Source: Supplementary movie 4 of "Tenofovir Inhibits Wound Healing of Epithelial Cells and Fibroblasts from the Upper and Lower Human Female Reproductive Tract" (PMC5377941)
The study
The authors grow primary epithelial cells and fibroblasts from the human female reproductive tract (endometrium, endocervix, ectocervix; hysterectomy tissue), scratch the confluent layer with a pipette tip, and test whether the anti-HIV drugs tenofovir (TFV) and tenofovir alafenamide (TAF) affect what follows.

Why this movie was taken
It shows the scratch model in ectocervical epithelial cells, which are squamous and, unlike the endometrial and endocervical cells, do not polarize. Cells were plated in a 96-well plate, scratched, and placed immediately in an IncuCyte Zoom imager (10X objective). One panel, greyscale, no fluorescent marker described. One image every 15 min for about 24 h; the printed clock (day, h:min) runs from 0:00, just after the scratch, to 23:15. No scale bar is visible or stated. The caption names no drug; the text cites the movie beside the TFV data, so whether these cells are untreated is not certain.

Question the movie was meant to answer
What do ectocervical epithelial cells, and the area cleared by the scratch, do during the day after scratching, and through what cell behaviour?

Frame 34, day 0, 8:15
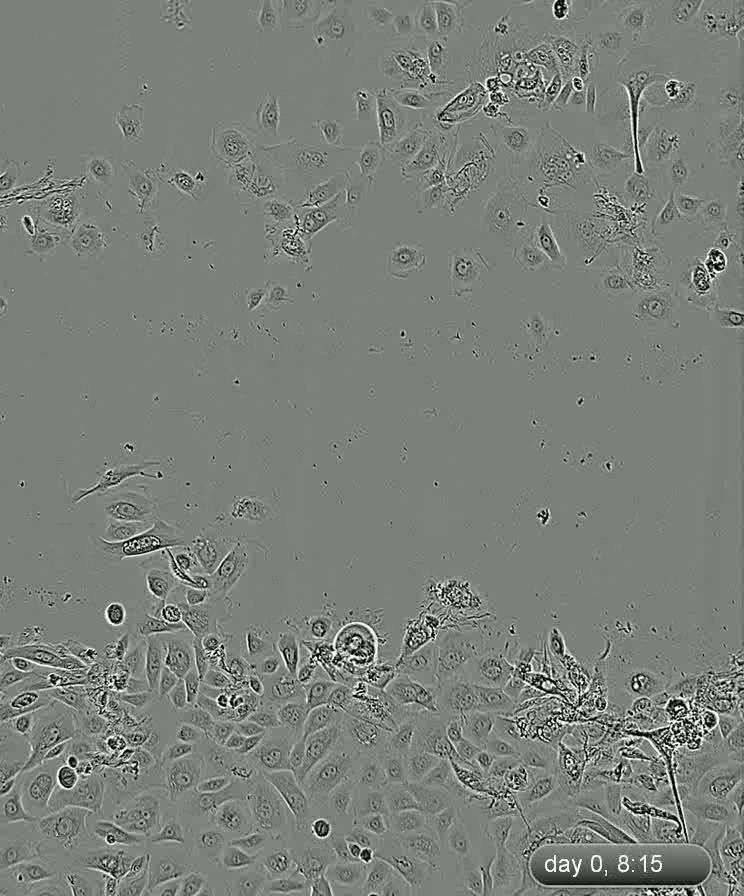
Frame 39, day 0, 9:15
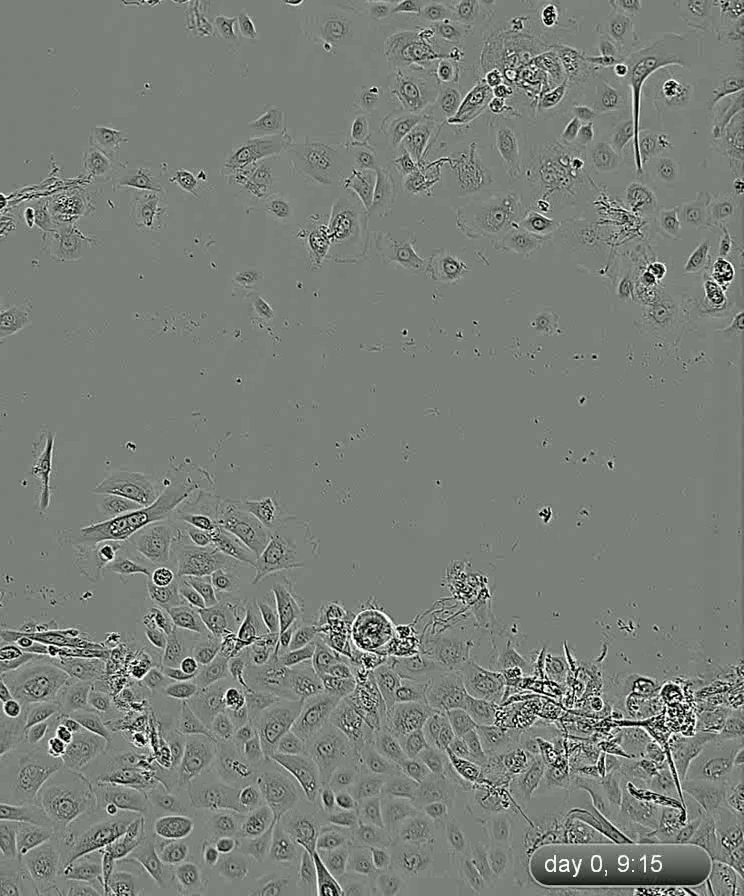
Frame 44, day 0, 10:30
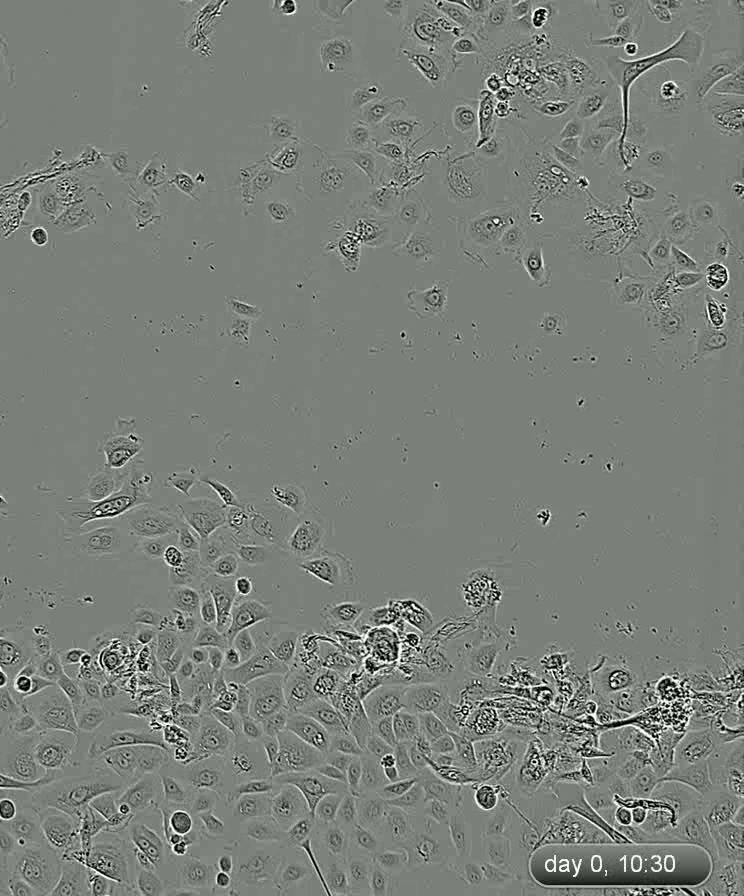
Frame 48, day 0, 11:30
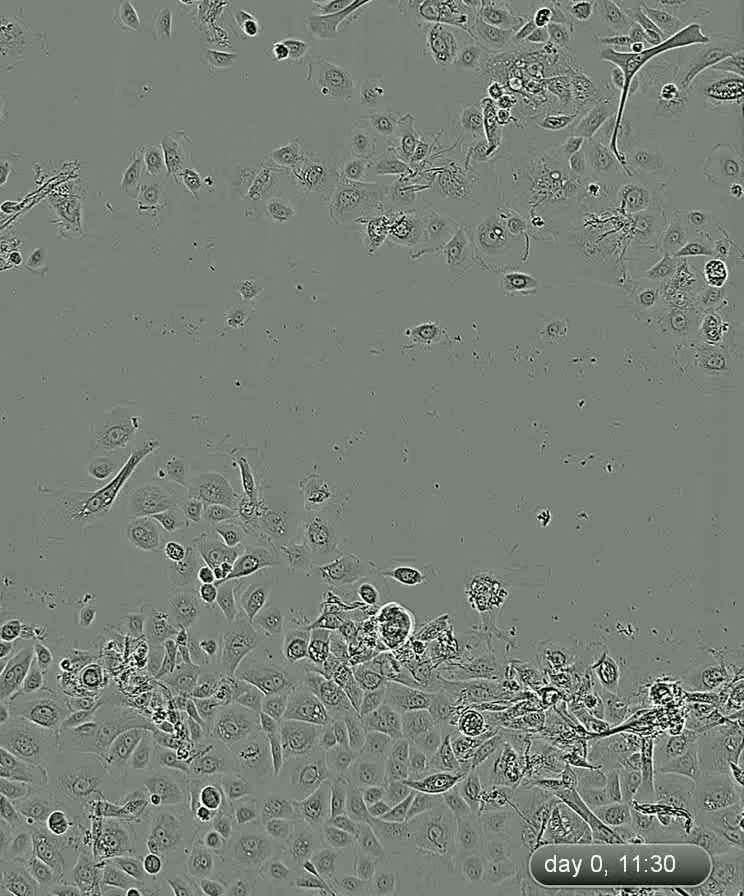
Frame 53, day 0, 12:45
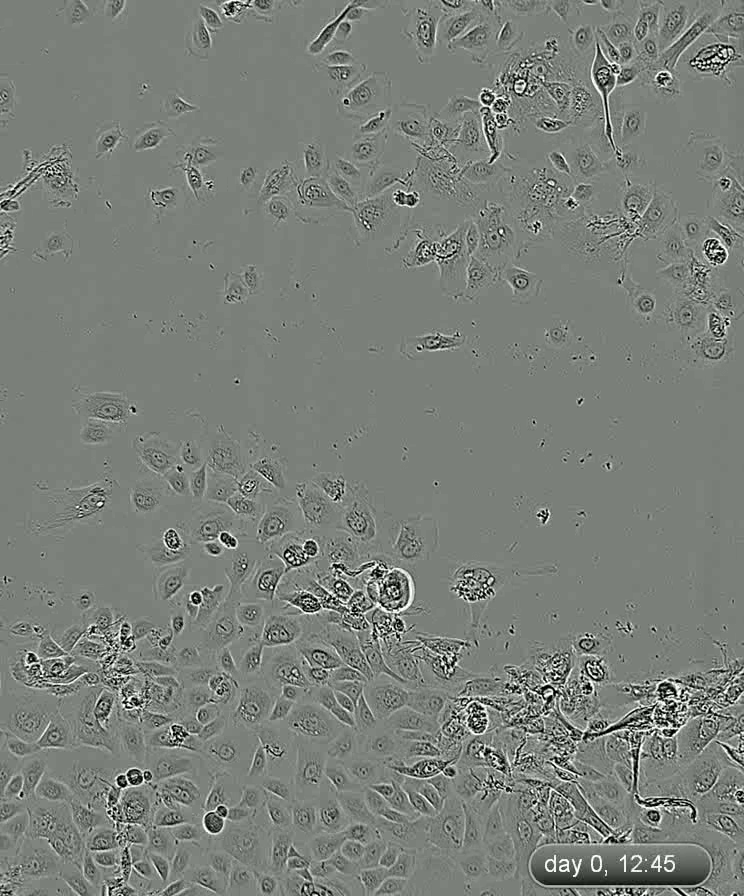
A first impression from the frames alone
A margin cell appears to gather wound debris, carry it, become vacuolated, then shed a residue and recover. Seen: up to about 7:15 a dark debris cluster and a fibrous patch lie on the plastic ahead of two elongated cells beside the swollen body. By 8:00 a granular cell occupies that spot and the cluster can no longer be distinguished. From 9:14 to 11:00 a fibrous net is stretched between this cell and the swollen body. The cell is packed with granules at 11:30 and has fewer, larger clear vacuoles by 13:30. From about 14:15 a dark beaded tail trails behind it, and from about 16:15 to 17:00 it separates into a smoother cell and a granular clump. Debris on uncovered plastic stays put. Established: keratinocytes can phagocytose particles and dead-cell remnants. Inference: this is a collect, process and shed cycle that clears the path, and the vacuoles may be phagosomes or macropinosomes. The earlier notes do not describe this cell. Alternatives: debris only sticks to the cell surface, or a stressed cell blebs and then recovers.

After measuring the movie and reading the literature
Cell gathers wound debris, then drops part
In one scratched culture of human cervical cells, one cell crawling into the gap picked up debris that had lain still for hours, carried it, and hours later pulled away from part of the load; whether it swallowed the debris or only wore it on its surface was not tested.

What this movie cannot test comes first: whether debris entered the cell, what the vacuoles contain, and whether the behaviour helps closure. The images are flat and unlabelled. The full sequence was seen in one cell of one movie, 1 of 3 debris-moving cells that I followed, and not every cell that met debris was scored.

Scratching a cell layer leaves remnants on the plastic: specks, clumps and fibrous patches. The first reader proposed that one ectocervical cell collected such material, became vacuolated, then shed a residue and recovered.

The sequence itself is real. After removing stage jitter with static specks, a dark cluster and a fibrous patch ahead of the margin stay in place for about seven hours. Around 7:30-7:45 a smooth elongated cell crosses the patch and lifts fibres. One frame later the cluster is at its edge, and by 8:15 the cell is a granular body. The emptied plastic stays empty: the cluster box holds zero dark pixels in frames 60-76, while uncovered control specks hardly change. That argues against debris having floated off or stayed under the cell.

The cell then rounds and carries its load. A few clear vacuoles show from about 12:45 to 15:15. From 13:15 dark granules gather on one side, a tail forms, and by 16:30-17:00 the cell has separated from a granular clump. These stages rest on inspection: my dark-pixel count was already high before the cluster was reached, its later fall is partly geometric, and the vacuole count was weak.

Corrections: the fibrous net runs mainly to a second debris-laden cell and part is left behind. Recovery is incomplete, since dark granules remain at the rear for hours. The clump is pushed along and taken on by following cells, and I could not exclude that it is itself a small cell.

Vacuoles do not settle uptake: another cell in this field carries similar ones without a visible pick-up in the frames viewed, and endometrial margin cells are full of them. Another cell drags a star-shaped cluster that stays outside. I therefore favour surface carriage, perhaps with some uptake, followed by rear detachment. The drug status of this well is uncertain.

The parts of the source paper I read and searched do not mention it, nor do Figures 1 and 3. The general phenomenon is known: spreading cell films clear particles, adsorb the excess on their membranes, and are stated to phagocytose debris (PMC5691206). What is left is one instance of fibre stripping and later partial loss of the load. Labelled debris with a pH-sensitive dye and confocal sections would decide.

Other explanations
1. Phagocytosis or macropinocytosis followed by expulsion of a residue, about 20%. For: vacuoles follow loading, and the closest paper reports debris phagocytosis by spreading cells. Against: no z information or acid marker; comparable clear vacuoles occur in other cells of the same field with no such pick-up in the frames I viewed, e.g. one lead cell at frames 28-64 that also loses most of them, and in endometrial margin cells. Whether vacuoles are commoner in debris-laden cells was not counted.
2. A stressed or partly dying cell that blebs and sheds a piece of itself, about 12%. For: rounding in frames 41-52 and a granular, lamella-like residue. Against: granularity appears in the same frames in which the debris leaves the plastic, and the cell respreads.
3. Debris floated away, or jitter or splice artefact, under 3%. Against: landmarks and uncovered specks stay put while the contacted debris moves.
4. The residue is a second cell, not a shed load. Not excluded: it has a small fan-like lamella at frames 62-67 but no nucleus I could see. This overlaps the other readings and gets no separate weight.

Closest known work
PMC5691206 (passages opened): 'How gluttonous cell aggregates clear substrates coated with microparticles'. SAME: leading cells of a spreading monolayer take particles off the substrate, clearing it; at high load particles also adsorb on the cell membrane; it explicitly mentions phagocytosis of cell debris by the spreading film (their Video S4). DIFFERENT: E-cadherin-GFP cell aggregates on fibronectin-coated glass with synthetic particles and confocal proof of uptake. LEFT AS NEW: only the single-cell sequence in a primary ectocervical scratch, with anchored fibres stripped and part of the load left hours later (n = 1); I did not find these in the passages read.
PMC7723264 (passages opened): keratinocytes bypass immobile hair follicles in scratch wounds; no passage found on debris.
PMC6796833 and PMC9381800 (not opened, a check listing only): nonprofessional phagocytes engulf dead cells or particles.
PMC7842960 (not opened, abstract only): fragmentation of migrating cells through failed rear detachment, a lead for the tail tearing.

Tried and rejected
Splice or jitter artefact: rejected by landmark registration. Debris floating off: rejected, it moves on contact while uncovered specks persist. Automatic cell tracking failed by locking onto the swollen body, replaced by hand-placed positions. Dark-pixel count as a measure of loading: rejected, already high before pick-up of the cluster. Correlation of the fibrous patch: had fallen by frames 20-22, so it does not date the peel-off. Star template match dropped after frame 82, so later motion is by eye. Bright-vacuole count: too weak. Not run: scoring every cell that met debris, and vacuoles in debris-laden against clean cells; the call budget was used up. Searches for epithelial debris clearing gave one close match.

